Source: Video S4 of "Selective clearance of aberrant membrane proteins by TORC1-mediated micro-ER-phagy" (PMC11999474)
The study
The authors use living budding yeast in which a misfolded ER membrane protein builds up, and test how different stresses affect it.

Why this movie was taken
To look closely at a single cell after about 30 min in rapamycin (200 nM), which mimics nutritional stress. The strain is doa10Δ atg1Δ: it lacks the ubiquitin ligase that normally marks this protein and a core macro-autophagy protein. Green is the misfolded protein, Deg1-Vma12-GFP. Magenta is FM4-64, which stains the membrane of the lysosome (vacuole). It is a 3D reconstruction from confocal z stacks; if Video S4, stacks are 5 s apart and the green channel is switched on and off at some time points, so loss of all green may be a display change. No clock is printed. Scale bar 2 µm.

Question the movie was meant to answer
Where is the green protein relative to the magenta membrane over time, and does that membrane change shape?

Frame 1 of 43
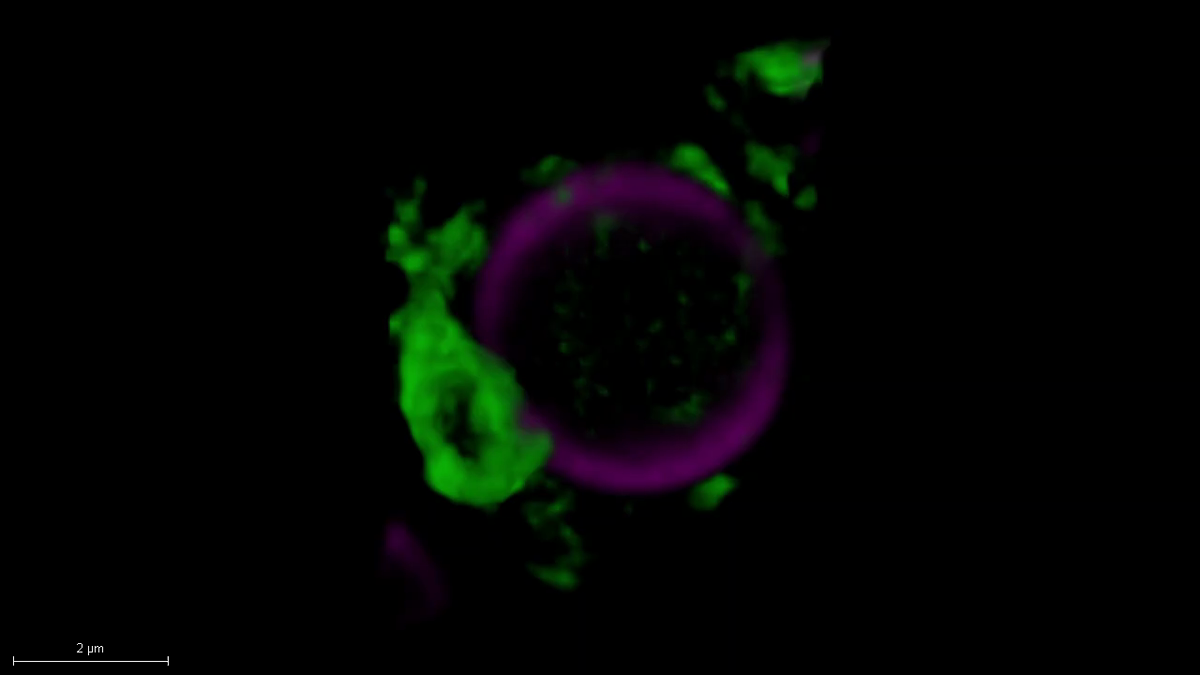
This budding yeast cell cannot clear a misfolded ER membrane protein by its usual route. Normally the ubiquitin ligase Doa10 recognises the Deg1 degron and sends such proteins to the proteasome; without Doa10, Deg1-Vma12-GFP builds up in the ER. Rapamycin inhibits TORC1, mimicking starvation and promoting delivery of cell material to the vacuole for breakdown. Because losing Atg1 blocks autophagosome formation, the experiment can ask whether the vacuole takes up ER directly, by folding its own membrane around it (microautophagy).

About 30 min into treatment, most of the protein is still outside the vacuole. It forms a thick ring around a dark core, about 2 µm across, which is probably the nuclear envelope, while the scattered outer patches are probably cortical ER. FM4-64 outlines a single, nearly round vacuole about 4 µm wide. The nuclear envelope presses against it, and at this contact a small lip of Deg1-Vma12-GFP overlaps the vacuole's edge. That could be early uptake or simply the close apposition typical of nucleus–vacuole junctions. Faint specks within the vacuole outline may be delivered GFP, which resists vacuolar proteases fairly well, but background or signal from other depths is possible. No clear inward fold of the vacuole membrane is visible yet.

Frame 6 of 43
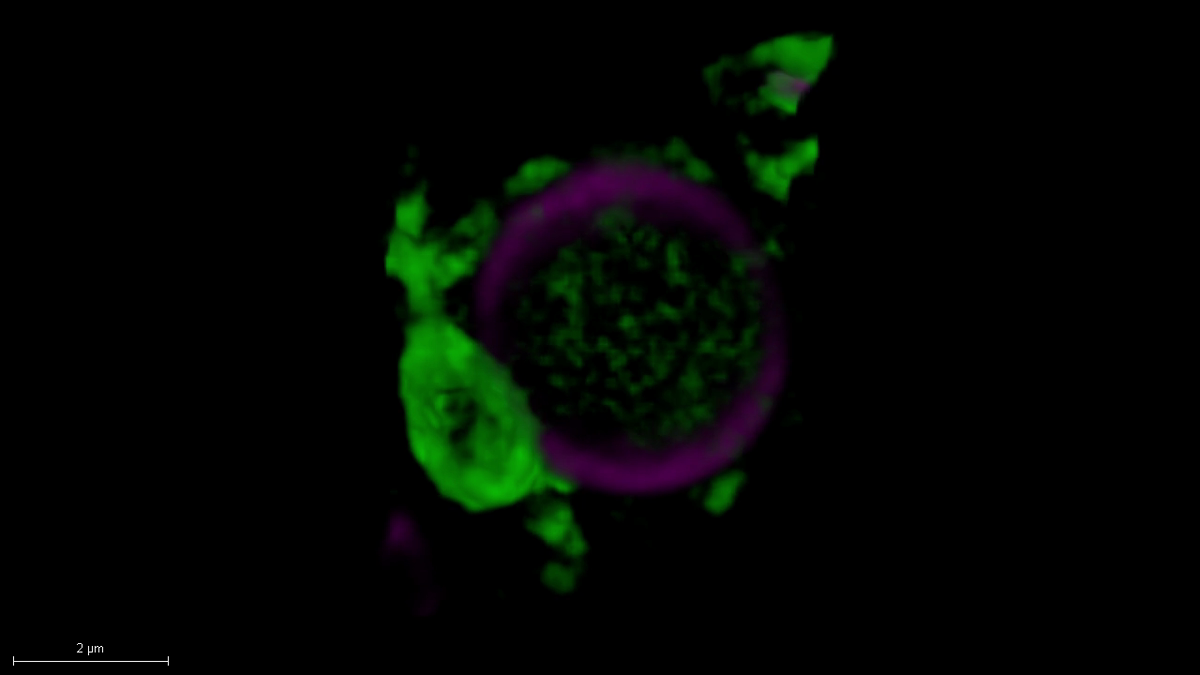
The ER keeps remodelling around a vacuole that has not yet folded inward. The lip of Deg1-Vma12-GFP that overlapped the vacuole's edge is gone, leaving the nuclear envelope in smooth contact with the vacuole. A thin strand now runs from the nuclear envelope's lower end along the vacuole's outer face. The lip was therefore more likely a transient ER protrusion than the start of uptake, although it may simply have rotated out of view. Cortical patches also change shape, as expected of ER, whose tubules and sheets rearrange within seconds in living yeast.

FM4-64 still marks a round vacuole with no invagination. Its signal is weak beside the nucleus, but equally weak on the side facing away from it, so the dimming is poor evidence that the junction excludes membrane components; polarised excitation of oriented dye would dim both sides. Specks within the vacuole outline become denser, but the nuclear ring fills in and several ER patches brighten too, so a gain or threshold change could explain this; it is not good evidence for new delivery.

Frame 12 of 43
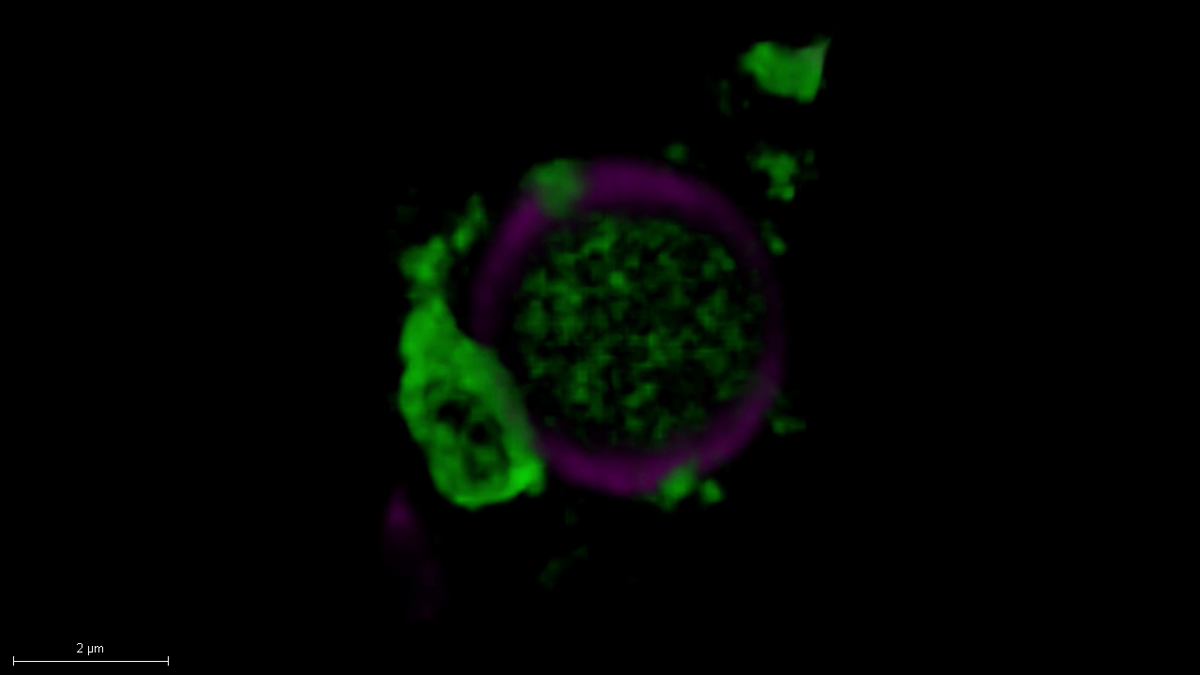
ER now sits against the vacuole membrane at two sites away from the nucleus, but neither shows uptake yet. Beside the nucleus-facing shoulder of the vacuole, Deg1-Vma12-GFP first stretches along the rim, then gathers over roughly 10 s (each stack is held for two frames; if stacks are 5 s apart) into a rounded patch overlapping it. Next to this patch, FM4-64 bulges outward by a little under 0.2 µm, close to the resolution limit. The membrane there may be pulled toward the ER, or a small FM4-64-positive vesicle may sit at the contact; either way the bend is the opposite of an inward fold. On the opposite side, a smaller patch also comes to overlap the rim. These could be docking sites for microautophagy, or mobile cortical ER passing above or below the vacuole. Elsewhere FM4-64 traces a round membrane, so the latter remains possible. The strand below the nuclear envelope thins and disappears, consistent with continuing ER remodelling.

The specks inside the vacuole fluctuate without a steady rise, again giving no evidence of new delivery. Yet they stay confined to the lumen while the surrounding cytosol is dark, which makes uniform background less likely; they probably reflect dilute GFP from earlier degradation, with noise making it grainy.

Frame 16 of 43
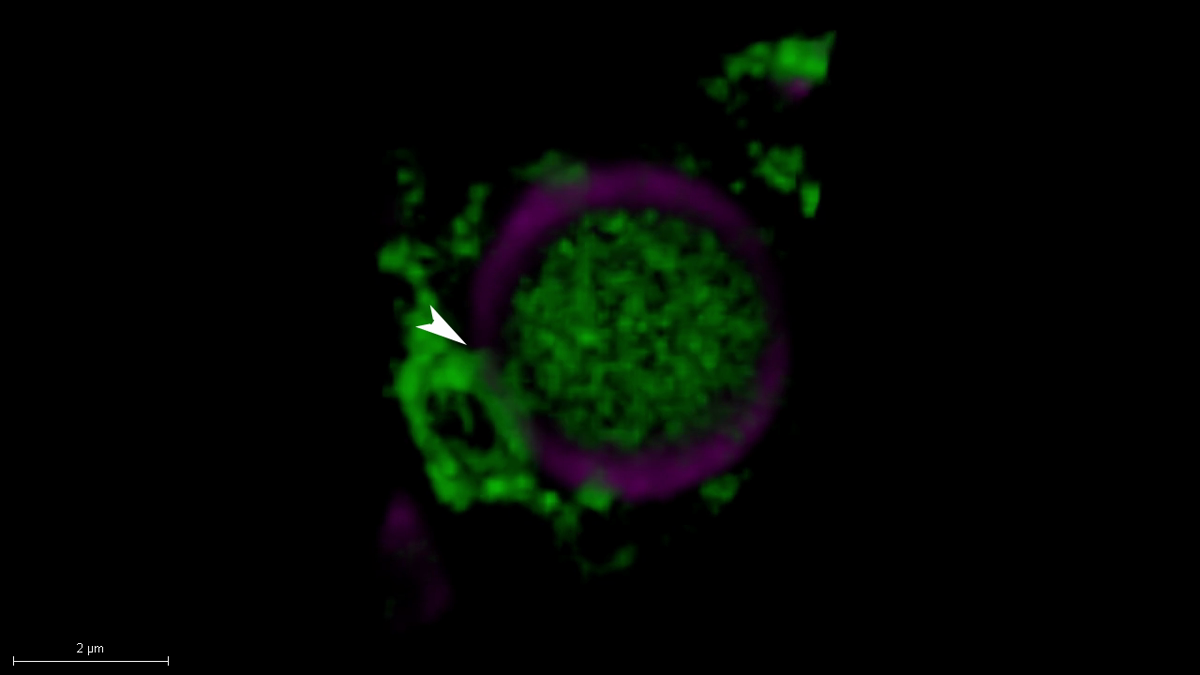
The contact between the nuclear envelope and the vacuole becomes the site to watch for ER uptake, though nothing has entered yet. The upper end of the nuclear envelope, until now a sloping shoulder, forms a blunt corner of Deg1-Vma12-GFP against the vacuole membrane. The authors' arrowhead marks this spot. The two signals overlap along the contact, but FM4-64 shows no inward fold, so close apposition at a nucleus–vacuole junction explains it equally well. In other work, piecemeal microautophagy of the nucleus at such junctions needs the core autophagy machinery [PMC7352367], so uptake here without Atg1 would need another route, as reported for ER whorls [PMC4163648].

The ER patch on the vacuole's shoulder flattens and fades outward instead of sinking in, which weakens the docking idea there. On the opposite side, a strand again extends from the nuclear envelope toward a patch on the rim, as mobile ER would.

The lumen signal rises by about two thirds while the nuclear envelope brightens only slightly, so a simple gain increase fits less well than before. Still, a lumen-wide rise within seconds, with no visible entry, probably reflects rescaled contrast or noise, which would lift a signal near the display's floor the most.

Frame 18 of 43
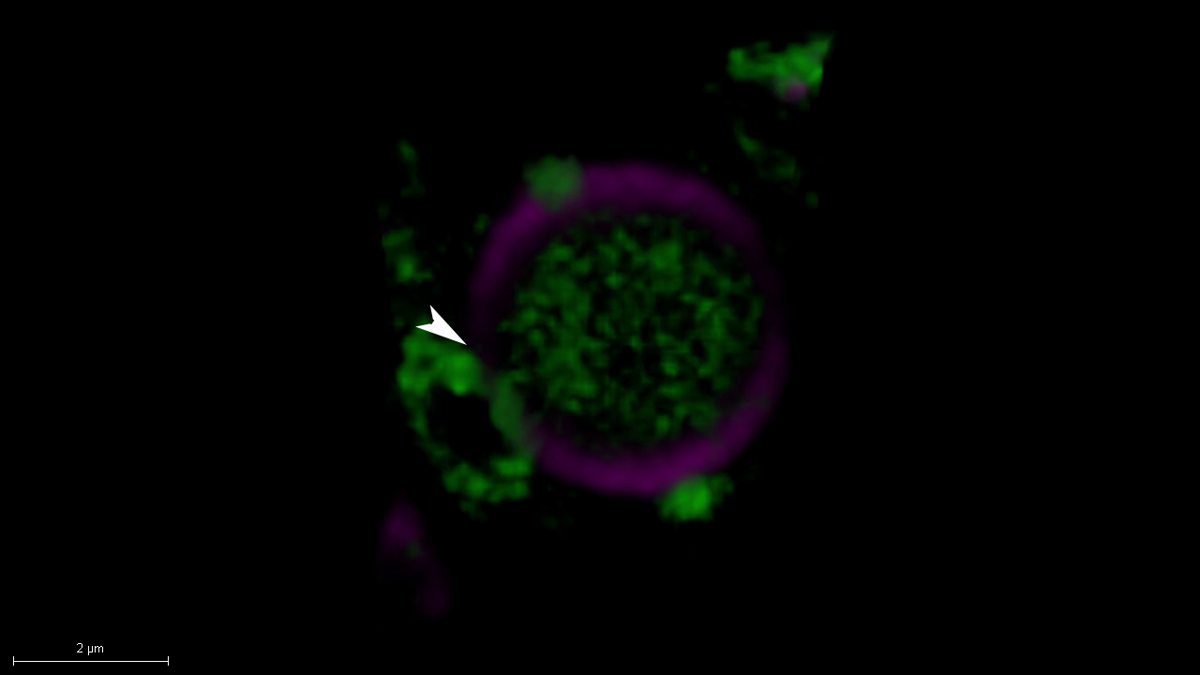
The nuclear envelope may be sorting into a distinct patch where it meets the vacuole, but the vacuole membrane has not wrapped it. Just below the arrowhead, a short, thick segment of Deg1-Vma12-GFP lies within the weak FM4-64 line, almost separated from the blunt corner by a dim gap. It could be ER being drawn into the vacuole's surface. However, the rest of the nuclear ring thins and breaks up too, so general signal loss could create the gap, and FM4-64 still shows no inward fold.

The shoulder patch is again compact, rounded and overlapping the rim, so I discounted that site too early: ER returns to or persists there. On the opposite side, the strand disappears while a larger patch gathers against the rim, through ER movement or merging.

The lumen signal becomes sparser again, along with much of the ER, so its earlier rise was probably noise or display scaling, not delivery.

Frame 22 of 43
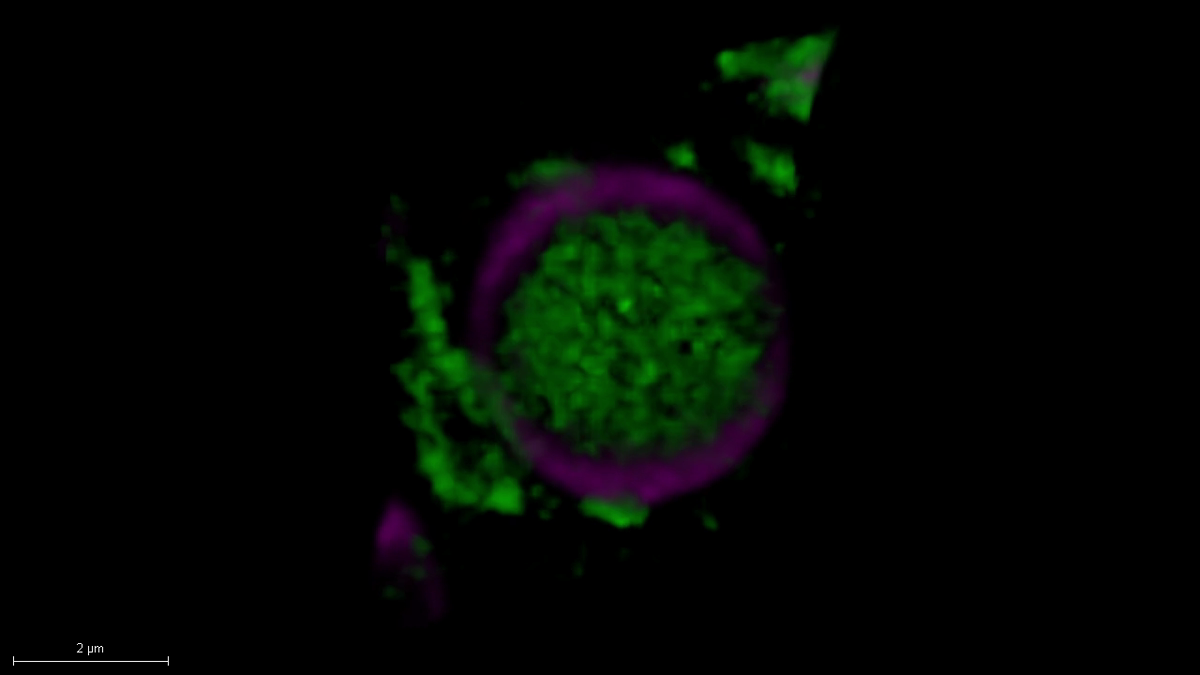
Misfolded protein condenses into a compact patch at the nucleus–vacuole contact while the rest of the nuclear envelope thins, but it does not enter. The thick Deg1-Vma12-GFP segment within the vacuole's edge fades to a thin trace, and a patch roughly half a micrometre across takes shape just outside the membrane, where the authors' arrowhead still points. In their rotating view of what is apparently the same stack, this patch abuts the vacuole from outside, beside a stretch of weak FM4-64, with no closed pocket around it. It could be cargo gathering before uptake, or ER held at the junction. It then joins a new strand running up beside the vacuole, so it is still continuous with, or touching, mobile ER.

The patch on the opposite side shifts nearly 1 µm along the rim toward the nucleus, while the shoulder patch spreads flat. Both behave like ER moving over the vacuole, not cargo held at a fixed docking site. FM4-64 still shows no inward fold.

The lumen signal first thins, then becomes nearly continuous. Outer ER roughly doubles in brightness at the same time, so gain or display scaling probably contributes; a sudden lumen-wide rise without visible entry is weak evidence for new delivery.

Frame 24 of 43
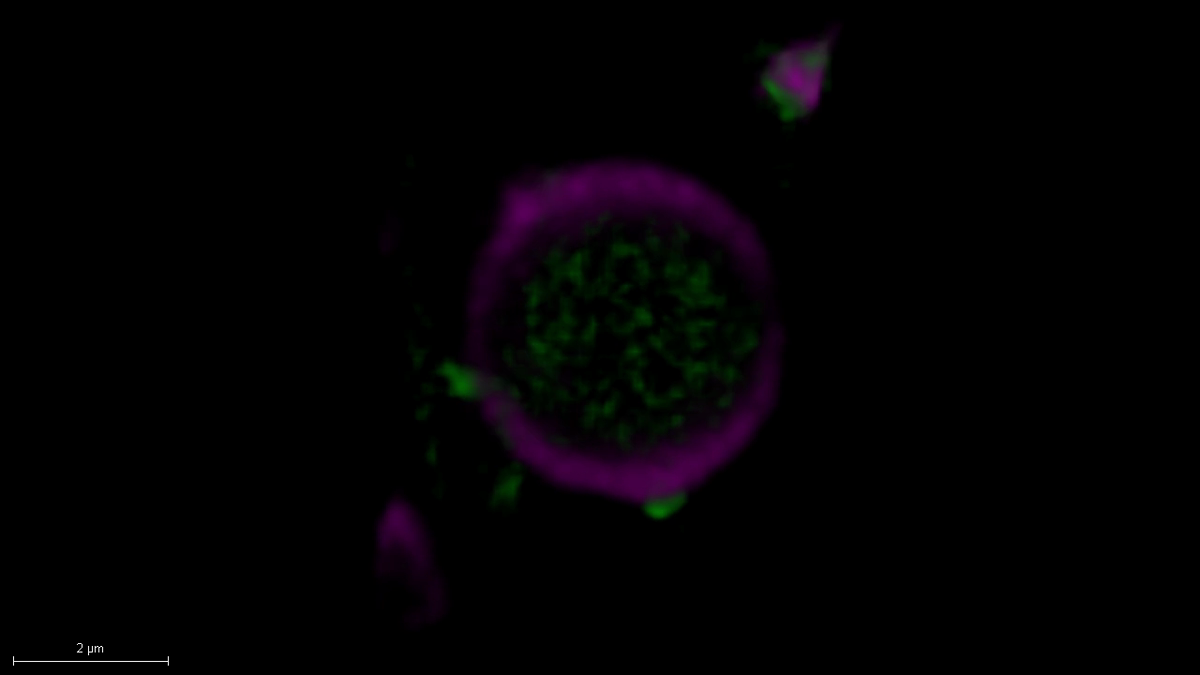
The compact ER patch at the nucleus–vacuole contact outlasts the ER around it. As the Deg1-Vma12-GFP signal drops throughout the cell, the nuclear ring breaks into faint traces, but a patch about half a micrometre long survives at the nuclear envelope's corner. The protein is therefore probably denser there than in the surrounding ER. The patch's inner end fades across the weak stretch of FM4-64, yet the vacuole outline is not measurably indented: any dip is about 0.05 µm, no larger than the outline's other irregularities. This fits close contact at a junction with little dye signal; a fold smaller than the microscope resolves cannot be excluded, and no closed pocket is visible.

At the vacuole's shoulder the membrane's outward bulge sharpens into a blunt corner about 0.15 µm high, although the ER patch there has disappeared from display. That is the opposite of engulfment there, and may be a small attached vesicle or local deformation. On the opposite side, the patch shrinks and lies farther from the nucleus, still like mobile ER.

The lumen signal collapses along with the ER, both by more than four fifths within seconds. That is too fast and too global for degradation, so display or detection changes explain it better.

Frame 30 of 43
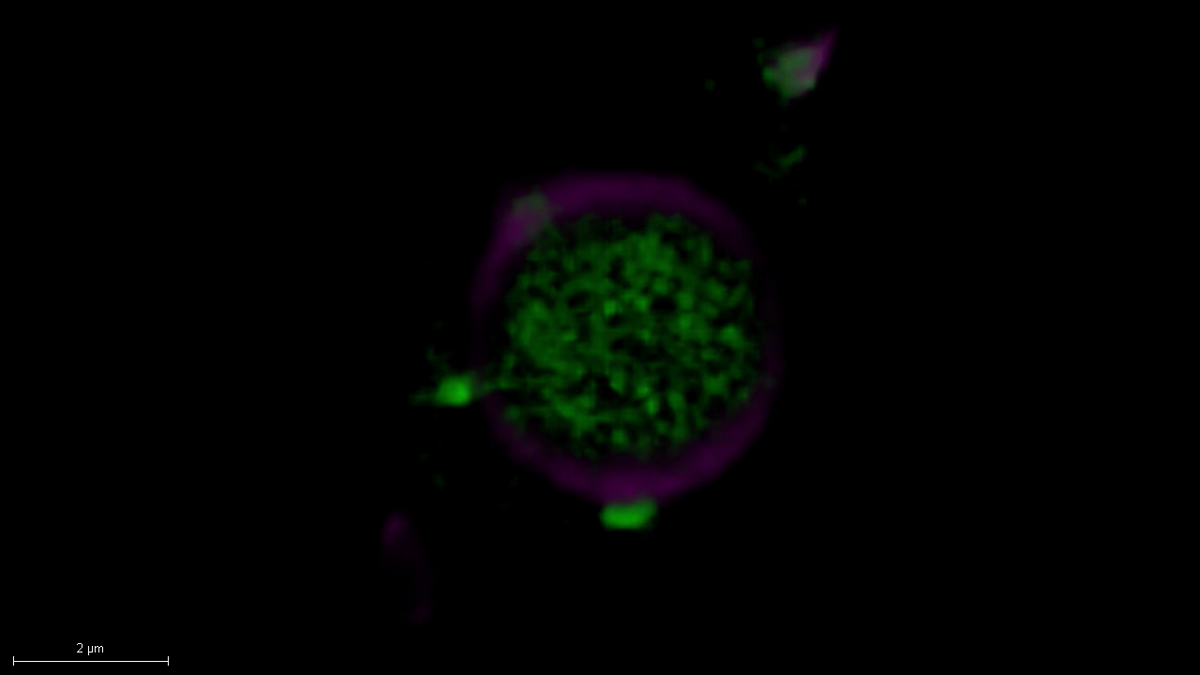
The nucleus–vacuole contact now looks more like a place where ER could enter the vacuole, though a membrane-wrapped pocket is still missing. The Deg1-Vma12-GFP patch there persists and becomes compact and bright, while the nuclear ring briefly returns as a thin loop and then almost vanishes. A fine thread of the protein now reaches from the patch across a weak stretch of FM4-64 toward the lumen. A similar link came and went earlier in this interval, so it could be a narrow ER intrusion or chance overlap with the lumen's grain.

The lumen signal jumps early, together with the ring's return, as a display change would produce, and it dips and recovers with the outer ER, but it stays high as the ring fades. That divergence fits protein delivery better than before. The loop reappears at the same place and size as the earlier ring, so the nucleus had not left view then; the ring's loss more probably reflects bleaching of the thin envelope, its signal falling below the display's floor, or real loss of protein.

ER reappears at the vacuole's blunt shoulder, and the outward bulge stays close beside it, so this is probably a lasting contact between ER and vacuole, or a vesicle carried with the ER. The opposite patch brightens and slides about 0.4 µm toward the nucleus, still outside.

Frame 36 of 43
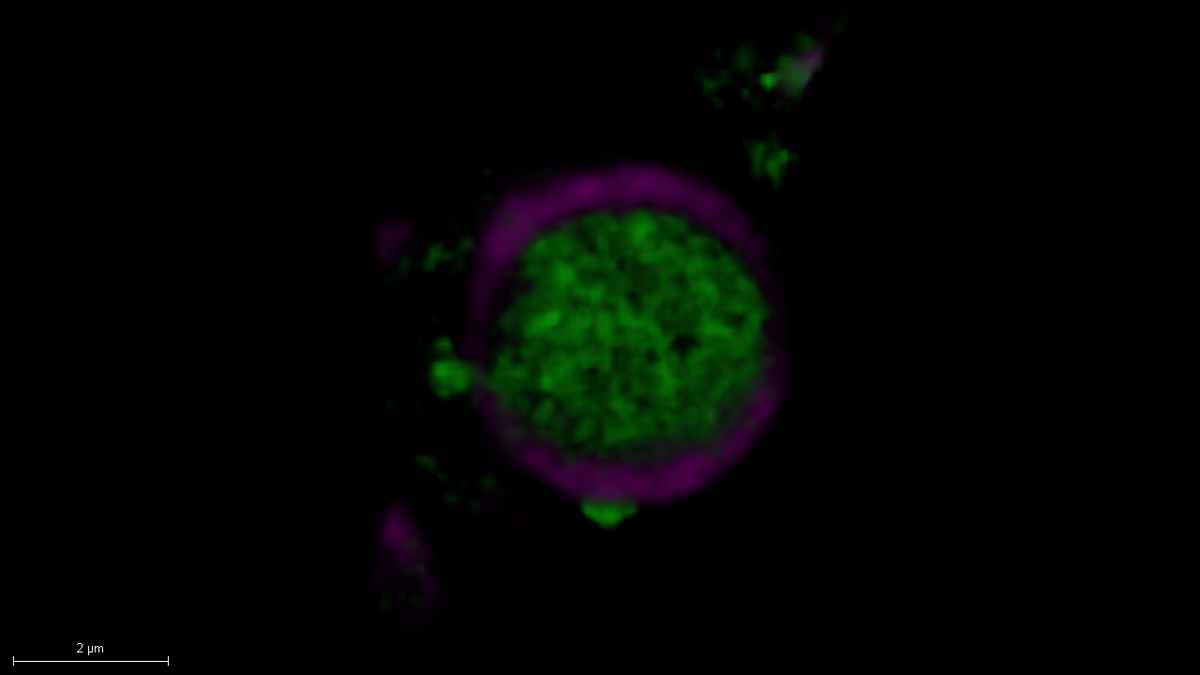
The nucleus–vacuole contact looks increasingly like an ER uptake site, because the link from the Deg1-Vma12-GFP patch to the lumen keeps re-forming in the same place. It is short and broad, withdraws to a stub against the membrane, then returns as a neck overlapping FM4-64. Recurrence makes chance overlap less likely and would fit ER repeatedly pushing into a shallow fold, but FM4-64 shows no closed pocket around it and the patch stays outside.

At the shoulder, the ER patch slides almost 0.9 µm along the rim toward the nucleus between two stacks, then goes about a third of a micrometre back and fades, briefly leaving a small spot just inside the membrane. That could be a piece entering, or ER passing above or below the vacuole, and the spot is hard to tell from the lumen's grain. The vacuole still bulges outward there by 0.1–0.2 µm, the opposite of engulfment.

The lumen signal falls and recovers along with the scattered ER, so I read too much into its earlier rise. Still, most GFP signal now lies inside the vacuole, which fits accumulated delivery. The nuclear envelope shows briefly as fragments of a faint loop in its old position before it fades again, so the nucleus had probably not left view; selective bleaching of the thin envelope remains an alternative. The opposite patch shrinks but remains outside.

